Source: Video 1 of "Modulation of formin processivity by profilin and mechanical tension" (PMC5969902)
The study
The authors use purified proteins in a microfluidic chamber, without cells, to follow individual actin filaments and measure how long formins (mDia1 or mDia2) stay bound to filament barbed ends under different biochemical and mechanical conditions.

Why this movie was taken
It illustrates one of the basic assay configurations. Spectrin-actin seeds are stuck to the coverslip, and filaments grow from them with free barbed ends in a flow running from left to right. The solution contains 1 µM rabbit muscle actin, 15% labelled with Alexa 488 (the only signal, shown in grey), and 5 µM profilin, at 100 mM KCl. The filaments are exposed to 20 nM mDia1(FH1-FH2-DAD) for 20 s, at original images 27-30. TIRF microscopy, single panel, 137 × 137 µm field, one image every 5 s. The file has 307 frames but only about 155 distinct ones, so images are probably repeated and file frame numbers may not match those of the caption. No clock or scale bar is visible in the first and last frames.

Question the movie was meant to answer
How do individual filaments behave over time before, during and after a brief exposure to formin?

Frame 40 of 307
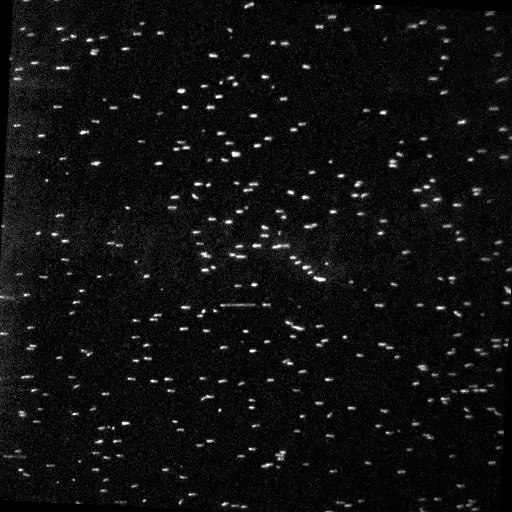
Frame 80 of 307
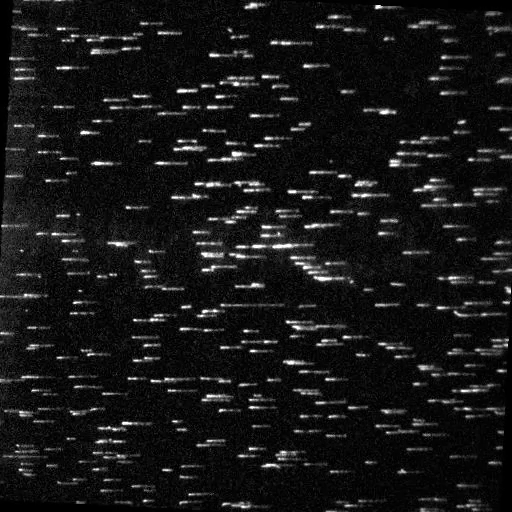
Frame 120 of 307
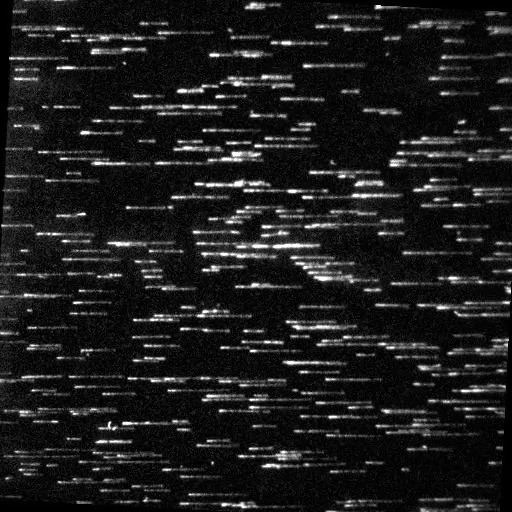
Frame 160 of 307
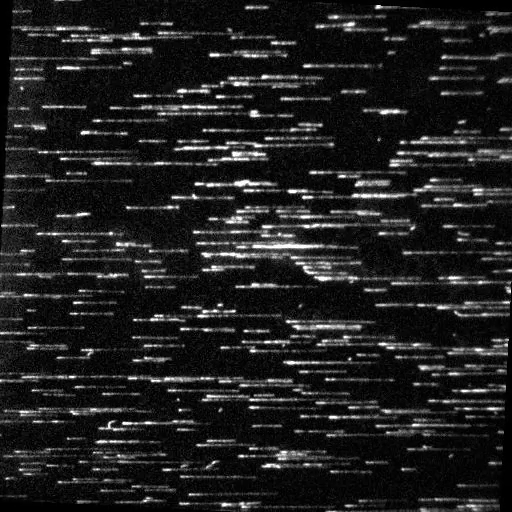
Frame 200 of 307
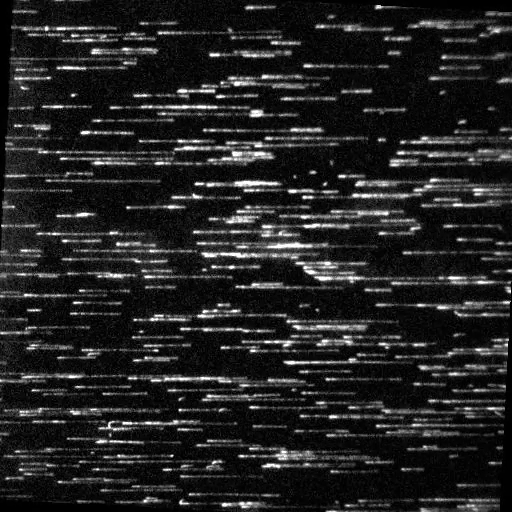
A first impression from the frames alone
Complete arrest of an elongating end for 30-90 s, followed by restart at full formin speed. Seen in the frames, from the notes' tracking: several ends that were growing at about 80-100 nm/s stop completely and then restart at the same fast speed while neighbours in the same solution keep growing. No formin is supplied at this stage. Established knowledge: an mDia1 end jointly held by capping protein pauses and can restart with the same formin (PMC4660058), but no capping protein was added here. Pauses were not seen in an earlier study of seed-grown filaments in flow (PMC3181223). Inference: mDia1 may stay on the end in a non-elongating state, or a trace capper may share the end with it. A tip briefly stuck to the glass or to a downstream seed is also possible. If real, 'stopped' is a third state that a two-speed analysis would score as dissociation.

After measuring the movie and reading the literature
Formin-driven actin ends stop, then restart fast
In one movie, 12 times on 10 actin filaments, an end growing at the fast speed given by the formin mDia1 stopped for about 25 to 120 seconds, and in 10 of the 12 cases it went straight back to fast growth; why it stops is untested.

Speed is the usual sign of formin in this assay: an mDia1-bound actin end grows fast, a bare end slowly. This movie shows a third behaviour. In kymographs of 122 isolated seeds, fast ends stopped completely 12 times on 10 filaments, for about 25-120 s. Neighbours kept growing, so frozen frames and drift are excluded. Ten of 12 restarted at 89-134 nm/s, one at an intermediate speed and one slowly. Two of the fast restarts were brief.

What cannot be tested here comes first. Formin is unlabelled, so its presence on a stopped end is inferred. No control without formin, with less light or on another surface is available for this condition.

The stop is likely a real loss of subunit addition. A tip that kept growing while held would jump 14-48 pixels on release; steps at restart were 0-5 pixels in all 12. This does not exclude a held formin that stalls because it cannot rotate.

Stops go with fast growth: 12 in about 8,700 s, against one clear and one doubtful in about 47,000 s of slow growth. The detector flags 60 of 64 artificial 35 s stops and 64 of 64 at 50 s in slow tracks. Per length grown, however, the excess is only 5-10 fold. Since slow ends rarely become fast, the simplest inference is that the same formin stays on in the ten fast restarts.

Sticking remains the main rival. A sideways-motion test that seemed to favour free tips, 9 of 12, failed its control: ordinary moving tips pass in 109 of 195. Against length-matched tips, paused tips rank from the 5th to the 100th percentile, with five clearly mobile, two very quiet but distorted by neighbours, and the rest undecided. Capping protein fits poorly, as 0 of 85 tips ended arrested and its known complex with mDia1 lasts longer. Light or labelled actin is open: Figure 2D shows label fraction lowering formin speed. Labelled mDia1 elsewhere mostly grew without appreciable pauses, against a general intrinsic state.

Video 3 has 3-4 reversible stalls among 188 segments under different conditions; Video 2 cannot resolve them.

The authors excluded sticking and stalling filaments. Figures 1, 2 and 6 show no such pause or state. The nearest result is the capping-protein pause of PMC4660058. What is left as new is a similar stop and fast restart with none added, in one movie, of unknown cause.

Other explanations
1. Formin tip briefly touches the glass (about 35%). For: formin-surface binding noted in PMC4660058; authors excluded filaments that seemed to stick; mDia1 senses torque (PMC5698482), so a non-rotating formin might stall. Against: no catch-up in 12 of 12, but a torsional stall would also give none. Sideways motion is inconclusive: the tip moved more in the pause than the same place did later in 9 of 12, but moving slow tips do so in 109 of 195, so this is no evidence. Ranked against length-matched moving tips, paused tips fall at percentiles 42, 24, 64, 89, 30, 72, 6, 100, 20, 31, 79, 5: as a group not distinguishable from free ends; 5 of 12 are clearly mobile. The two lowest (y322 x332, y190 x436) also have centroids pulled 2.7-2.9 px by neighbours, so they are unreliable.
2. Trace capping protein (about 10%). For: same appearance. Against: CP leaves the ternary complex at 1.8e-3/s and most lose formin; 0 of 85 tips ended arrested. The two non-fast restarts fit it slightly better.
3. Light-damaged or labelled actin (about 15%). PMC4660045 suspects photodamage for permanent stops. Figure 2D shows formin-bound speed falling and dissociation rising with label fraction, which fits. Rarity in slow growth speaks against, but the excess is only 5-10 fold per length.
4. Downstream seed or filament (about 5%): no early spot at most points; y190 x436 and y295 x73 have nearby signal.
5. Tracking error or repeated images: below 2%.
6. Formin loss and rebinding: below 5%; bare ends would keep growing slowly.

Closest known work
Nearest: PMC4660058 (opened, passages): mDia1 ends paused by added CP, same labelled formin then resumes fast growth. Left as new: similar stop and fast restart with no CP added, shorter, 10 of 12 restarting fast; formin retention is inferred here, shown there.
PMC4660045 (opened, passages): without CP most mDia1 ends grew with no appreciable pauses; occasional stops put down to photodamage. Speaks against a general mDia1 state.
PMC12263155 (opened, passages): FHOD3L pauses of about 12 s before bursts, none without formin; another formin, before the run rather than within it.
PMC3181223 (opened, passages): no elongation pauses without formin in flow.
PMC4375888 (opened, passages): occasional barbed-end pauses with tethering proteins; earlier TIRF pauses attributed to artefacts.
PMC5698482 (opened, abstract and introduction): torque sensitivity of mDia1.
PMC9816646 (opened, passages): open and closed mDia1 states by EM, no arrest in passages read.

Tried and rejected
The tip-versus-later-interior sideways test (9 of 12) was dropped after its control gave 109 of 195. Simple centroid scatter is noise-dominated; the pooled covariance is dominated by y445 x226. The median paused covariance (0.068) is below the medians for moving tips (0.083-0.175), which is against free ends, but length-matched ranks show no clear shift. My first count of 11 of 12 fast restarts was corrected to 10 of 12. The automatic gap list (804 events) and most automatic slow stalls were rejected by eye. Video 2 band gaps were insensitive. Episodes of slowing only (y257 x293, y207 x246) were not counted. Fast pauses were chosen by eye and tracker together, not blind.

